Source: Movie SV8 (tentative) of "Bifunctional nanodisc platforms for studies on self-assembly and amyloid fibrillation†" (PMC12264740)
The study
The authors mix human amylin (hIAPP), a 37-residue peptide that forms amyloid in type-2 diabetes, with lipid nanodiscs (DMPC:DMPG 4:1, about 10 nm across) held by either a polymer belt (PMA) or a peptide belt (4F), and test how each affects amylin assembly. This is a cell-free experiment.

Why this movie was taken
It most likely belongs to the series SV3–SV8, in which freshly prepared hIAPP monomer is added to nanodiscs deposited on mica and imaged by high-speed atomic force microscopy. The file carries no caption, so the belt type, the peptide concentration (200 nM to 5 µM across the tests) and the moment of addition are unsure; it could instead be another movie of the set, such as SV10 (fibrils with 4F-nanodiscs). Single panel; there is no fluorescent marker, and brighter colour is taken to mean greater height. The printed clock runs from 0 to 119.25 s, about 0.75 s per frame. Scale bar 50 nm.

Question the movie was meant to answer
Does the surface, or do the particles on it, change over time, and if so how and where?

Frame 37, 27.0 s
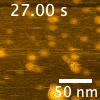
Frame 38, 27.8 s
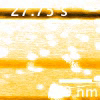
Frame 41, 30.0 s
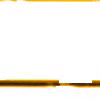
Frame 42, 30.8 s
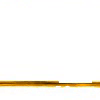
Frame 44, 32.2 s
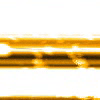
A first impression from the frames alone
Disc-sized low particles start to accumulate within seconds of the disturbance, with no such trend before it. Frames: the notes count about 25 disc-sized spots both before the disturbance and at 36.0 s, then about 34 by 41 s and 40 by 45.8 s, while the original discs stay in place. The surface therefore switches from steady to filling around one event. Established: amylin is cationic, while mica and DMPG are anionic. Inference: added peptide could screen or bridge these charges, so discs or peptide-lipid particles that formerly stayed in solution now stick. More discs carried in by mixing, or a salt or buffer change, would also fit. Neither the amylin addition nor the belt type is confirmed.

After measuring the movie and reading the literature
Added amylin fills gaps between lipid discs
In one movie, low round spots begin to fill the bare surface between fixed lipid discs about ten seconds after amylin is added; the paper already reports this filling, but not its timing or the early stage of separate spots, and what the spots are made of is untested.

No buffer-only injection or peptide-on-bare-mica movie was available, so what caused the filling and what it is made of are inferred.

The movie's identity is settled. Fig. S3 prints its 102.75 s frame as 4F-nanodiscs plus 5 uM hIAPP, so it is SV5, with hIAPP added at 28 s. The white-out at 27.75-35.25 s coincides with that.

The observation is real, as one event in one movie. The spot count is flat for 27 s (21.7, slope 0.03 +/- 0.05 per s), unchanged in the first two frames after the blank (19, 22), then climbs at 1.33 +/- 0.22 per s to 36 by 44 s. None of 23 earlier windows of that length exceeds 0.54 per s, and scaling the threshold to disc brightness keeps the rise: 20.7, then 21.0, 27.2 and 31.4. So it begins about 10 s after addition. Of 19 original discs, 17-18 are re-found until 47 s, but only 14 of 18 at 52.5 s. Up to 46 s newcomers have disc-like apparent width and about half the brightness, then broaden and merge.

Elsewhere, all four movies at 1-5 uM (one identified by inference) fill and neither at 0.2 uM does, within tens of seconds at 5 uM and hundreds at 1 uM with 4F. That favours the peptide over stirring, but there is one movie per condition, and the spot count rose a little in both 0.2 uM movies (24.8 to 29.7; 26.8 to 30.3). The clean switch is not repeated: SV4 was already rising before addition and SV8's rise is small.

The reader's preferred idea, that discs or peptide-lipid particles now stick, is possible but not favoured. Intact discs should be as bright as the originals, and SV8 fills at a stated 50 nM lipid, by my estimate too little for a full bilayer. Against that, this sample had 10 uM lipid, 4F-disc samples leave other objects on mica without hIAPP (Fig. S4), and the tip makes width a weak test.

The authors already state the main point, using this movie: hIAPP fills the space between discs within about 10 minutes, without fibres. They do not give the onset, the low-particle stage or rates. Searches found no other report of this filling. What remains is a small kinetic detail from one movie.

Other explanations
1. hIAPP recruits or bridges discs, or lipid/4F material, from solution (about 25%). For: disc-like apparent width; 10 uM lipid here; opposite charges (established knowledge); Fig. S4 shows 4F-disc samples without hIAPP depositing other objects on mica. Against: half brightness; filling at 50 nM lipid in SV8. Width is a weak test because the tip broadens small objects.
2. Injection stirring or buffer change brings material down, peptide not needed (about 15%). For: no buffer control; the small count rise right after addition in the 0.2 uM PMA movie. Against: no lasting filling in 2 of 2 movies at 0.2 uM; the same stated acetate buffer. Weakness: SV3's field was already crowded.
3. Imaging artefact (tip, gain, refocus; under 5%). Against: gain-scaled count, three thresholds, re-found discs and an unchanged count at 36 s. Later fading of discs may be partly display flattening, outside the stated window.

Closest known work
PMC12264740 (source, opened): same event in the same movie; it lacks the kinetics and the separate-particle stage. PMC7352471 (opened, passages read): HS-AFM review of A-beta and amylin by overlapping authors; similar method, no disc-gap filling in the passages I read. PMC13740689 (opened, passages read): hIAPP round and donut oligomers with lipid vesicles by AFM at 0.5-16 h, mostly about 6-10 nm thick; later and taller. PMC3634446 (abstract only): simulated hIAPP adsorption to anionic bilayers. Left as new: onset about 10 s and the low-particle stage, in one movie.

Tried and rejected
Artefact of gain or threshold: rejected. My first re-finding figure (18-19 of 21 within 4 px) was loose and counted late spots near old positions; replaced by the 2.5 px test with a random control. Persistence correlation (0.59 before, 0.41 after): not separable from drift, unused. SV4 as a repeat of 'no trend before': failed, slope 0.26 per s at 45-65 s before addition and 0.25 at 73-100 s after. Fill index in inferred SV7: did not rise (0.45 to 0.40), so its filling rests on the frames and on contrast falling from 68 to 49. SV8 count: 35.1 before, 40.0 at +30-60 s, a small rise. Belt comparison of delay: one movie each and unequal starting density, so not claimed.

